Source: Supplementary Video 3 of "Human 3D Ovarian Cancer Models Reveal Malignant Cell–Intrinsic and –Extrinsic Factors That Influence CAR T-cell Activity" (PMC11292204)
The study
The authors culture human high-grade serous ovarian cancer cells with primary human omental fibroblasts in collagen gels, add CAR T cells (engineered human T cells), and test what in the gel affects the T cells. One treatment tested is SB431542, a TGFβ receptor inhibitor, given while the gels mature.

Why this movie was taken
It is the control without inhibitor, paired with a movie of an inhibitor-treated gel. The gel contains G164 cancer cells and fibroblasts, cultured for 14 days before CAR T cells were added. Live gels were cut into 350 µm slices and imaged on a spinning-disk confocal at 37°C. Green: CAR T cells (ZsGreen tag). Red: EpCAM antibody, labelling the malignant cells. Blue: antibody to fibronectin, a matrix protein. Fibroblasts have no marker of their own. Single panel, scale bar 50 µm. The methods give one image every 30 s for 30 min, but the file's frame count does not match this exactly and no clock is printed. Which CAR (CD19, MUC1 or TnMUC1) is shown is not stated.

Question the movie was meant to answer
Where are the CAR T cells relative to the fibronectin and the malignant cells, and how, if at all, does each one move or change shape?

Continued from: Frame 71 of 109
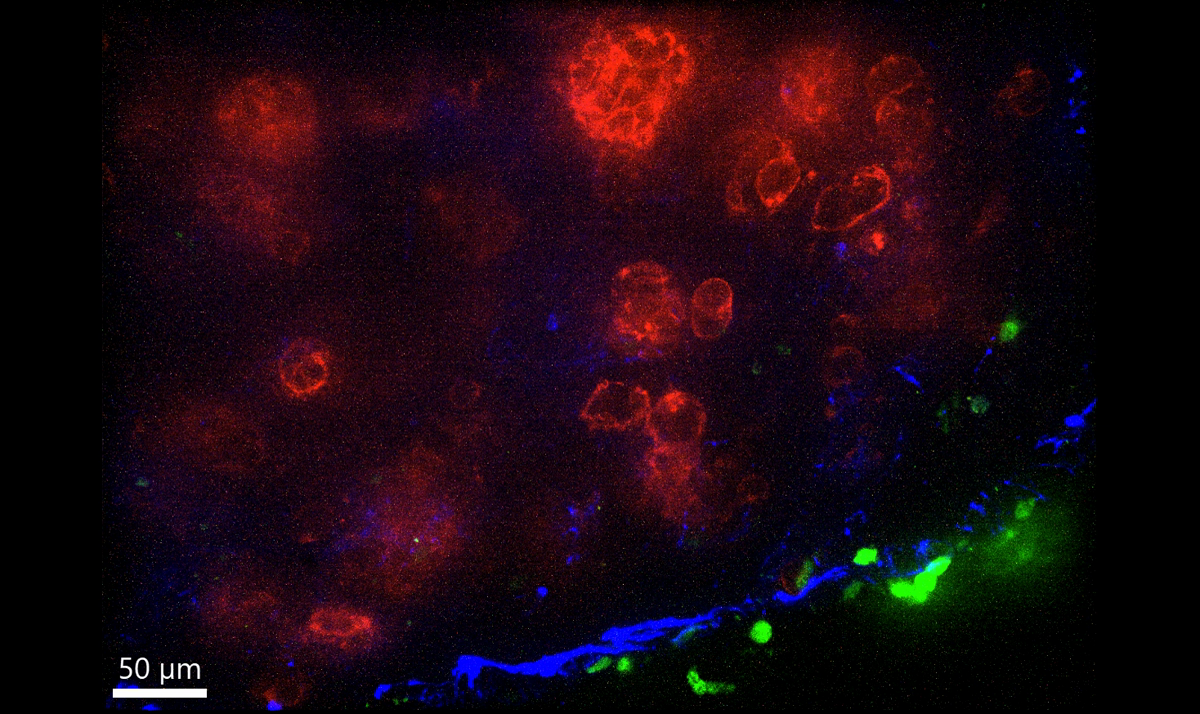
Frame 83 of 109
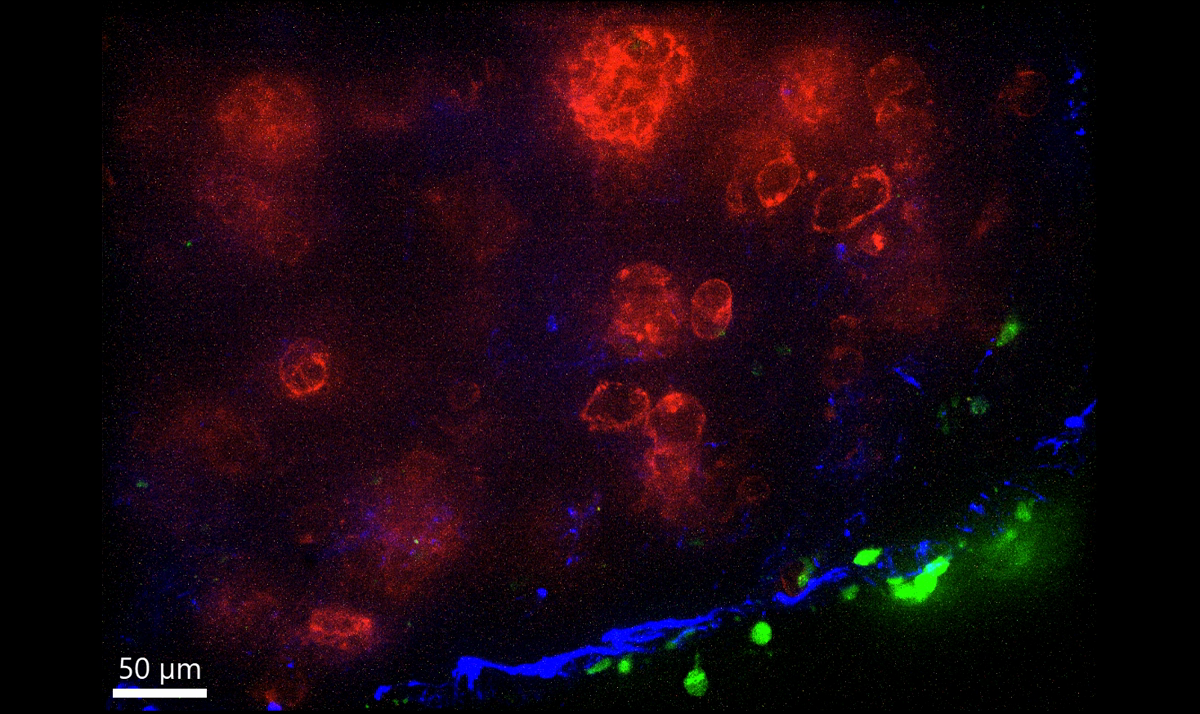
The CAR T cell outside the band abandons its sideways front, so that arm was another short-lived protrusion. Over about three minutes it first pulls in the arm, rounds into a body about 15 µm across, then late in the interval shows a thin process nearly 10 µm long pointing toward the gel. The body hardly moves, so this is loss and rebuilding of polarity without travel. The process may be an actin-driven probe, but a retraction fibre or trailing tail would look similar, so it is not yet evidence of attraction to the targets.

At the malignant cell beside the band, the ZsGreen-positive body condenses from a strip into a compact patch still against the EpCAM ring. That suits a T cell holding and reshaping its contact, though a focus change could contribute. The ring persists, without clear killing. The small patch at the oval malignant cell's rim, which had faded, returns at the same place, as a held contact or a stuck fragment moving in and out of focus would.

The strip-shaped cell pushes a front past the end of its fibronectin strand and partly draws back. The cell just inside the band again tapers along the margin, and the clump smooths into a crescent. None gains depth, and the nests stay intact.

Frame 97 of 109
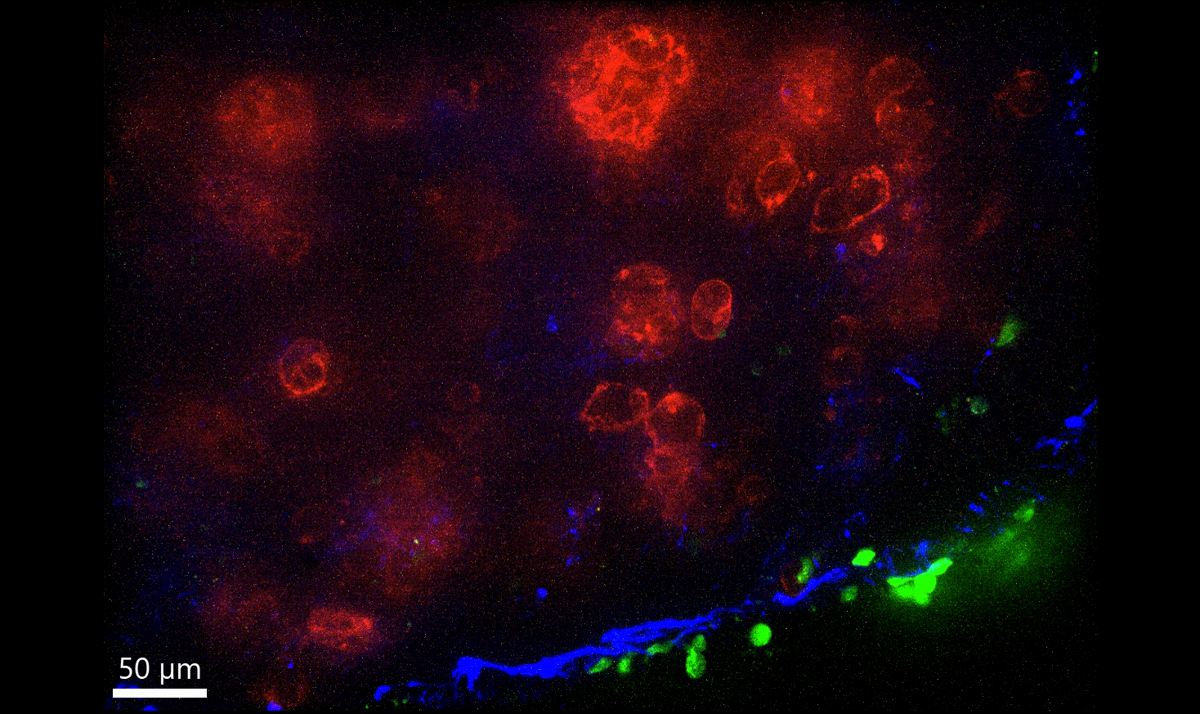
Two CAR T cells now travel, and both end at the outer face of the fibronectin. The cell outside the band reverses direction and crawls back, so the thin process seen last time was probably its new leading front rather than a trailing tail. Over about three and a half minutes the process thickens into a broad lobe that reaches the outer fibronectin strand, and the main body follows by about 10 µm, mostly early to mid-interval, before stopping there. Actin-driven protrusion, re-adhesion and rear contraction would explain this order. An inward cue, chance turning and a barrier all remain possible.

The strip-shaped cell slips off the end of its strand, advances about 12 µm along the outer face, most of it within about a minute and a half, then stops and brightens as a compact spindle. It has followed this matrix for roughly 50 µm without entering. Ovarian tumour stroma acts on T cells both as barrier and as guide (PMC4600956), and this path fits that double role.

The ZsGreen-positive body beside the malignant cell brightens and stretches along the EpCAM ring toward the gel interior, supporting a live, mobile contact. The ring persists, so killing is not shown. The cell just inside the band compacts and the clump becomes lobed again, but no cell crosses.

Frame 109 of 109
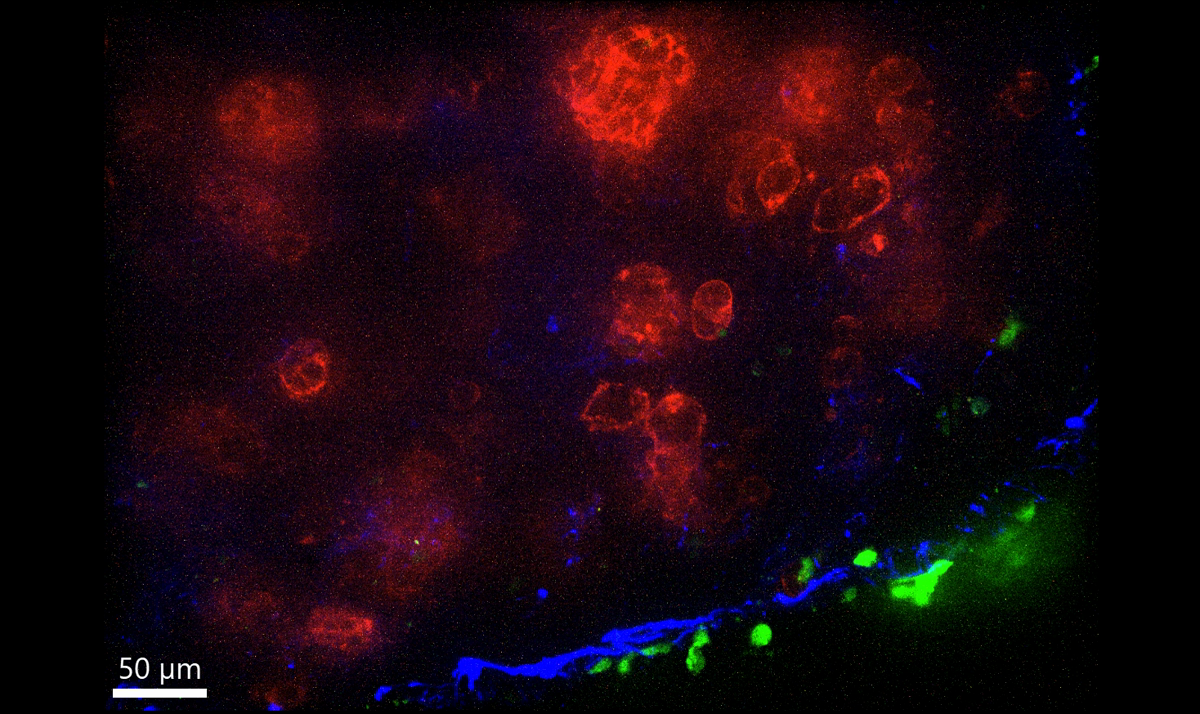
The CAR T cell that returned to the margin edges onto the fibronectin. Over about three minutes its inner lobe lengthens by about 5 µm until it overlaps the outer strand, a narrow neck forms, and the outer body shrinks and follows by only a few micrometres. Adhesion at the front with contraction behind would explain this hourglass shape, as would squeezing at a tight spot. The T cell that had crawled along the band now stays where it stopped, touching a stationary neighbour, and the clump draws in its outer lobes.

The ZsGreen-positive body stays against the EpCAM ring, reshaping slightly, so a lasting contact is likely but killing remains unshown. The cell just inside the band rounds up without advancing.

Across the movie, marginal T cells extend, retract, leave, return or slide along the fibronectin for about 50 µm, yet none visibly crosses and the nests stay intact. They are motile but travel beside the matrix rather than through it; whether TGFβ-dependent matrix causes this needs the inhibitor-treated gel.

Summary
CAR T cells here must leave the gel margin, pass fibronectin and reach EpCAM-positive cells. Fibroblasts, unmarked, probably built that matrix. The file shows most images twice; its 55 distinct images span about 27 minutes at 30 s each. From the start, most bright T cells lie along the outer face of the fibronectin band. Several extend, round up or flatten along it, probably by actin protrusion and myosin contraction, while the clump reshapes in place. One cell stretches outward from frame 20 (5 min), detaches by frame 42 (10.5 min), changes direction without sustained travel to frame 83 (20.5 min), then returns to the fibronectin by frame 97 (24 min). Its neighbour slides about 50 µm along the band, a little over 2 µm per minute, and stops on the outer face by frame 97. Beside one malignant cell just inside the band, a ZsGreen-positive body becomes distinct between frames 56 and 71 (by about 16 min) and persists, probably a T cell in contact. No T cell visibly crosses, and the malignant nests stay intact. The T cells are motile but gain almost no depth.

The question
The movie answers the description clearly for the margin and only partly overall. Most CAR T cells stay along or just outside the fibronectin (frames 1 and 109); a few lie inside it. They change shape, and two clearly crawl: one leaves and returns (frames 20, 42, 71, 97, 109), and one follows the band lengthwise (frames 12 to 97). The rounded cell, the clump and the cell just inside the band stay put to within a few micrometres. Fibronectin and malignant cells keep their positions and shapes. One malignant cell probably has a T-cell contact (frames 71–109), and an oval one may (frames 42–56 and 83–109), without visible killing. Whether fibronectin blocks, holds or merely marks the margin is not answered; one optical plane could also miss crossings. The paired inhibitor-treated movie shows little fibronectin and T cells spread among malignant cells, some with drawn tracks tens of micrometres long. That agrees with a matrix effect, but it is a single gel with no fibronectin-lined margin in view.

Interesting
1. One T cell crawls about 50 µm along fibronectin without entering, so the band may be a track as well as a wall. In human ovarian tumour slices, fibrous stroma acts as both (PMC4600956). The path is sure; guidance by fibronectin itself, rather than by unseen collagen or the gel edge, is not. Collagen imaging and integrin-blocking antibodies on many tracked cells would test this.

2. One T cell leaves fibronectin, then comes back. Adhesive or chemokine cues could recall it, but chance turning is equally possible with one cell. T cells also reverse repeatedly between tightly spaced collagen fibres in ovarian tumours (PMC4600956), though what this cell crawls on is unseen. Tracking many cells with pertussis toxin, which blocks most chemokine receptor signalling, would help.

3. T cells already inside also hardly advance, and a probable T cell stays beside a malignant cell without visible loss of its EpCAM ring. Deeper collagen or missing cues may limit the first; weak recognition, slow killing or mere overlap in depth may explain the second. The observations are moderately sure, the causes uncertain. Z-stacks with calcium and caspase reporters, comparing the CARs, would distinguish these.

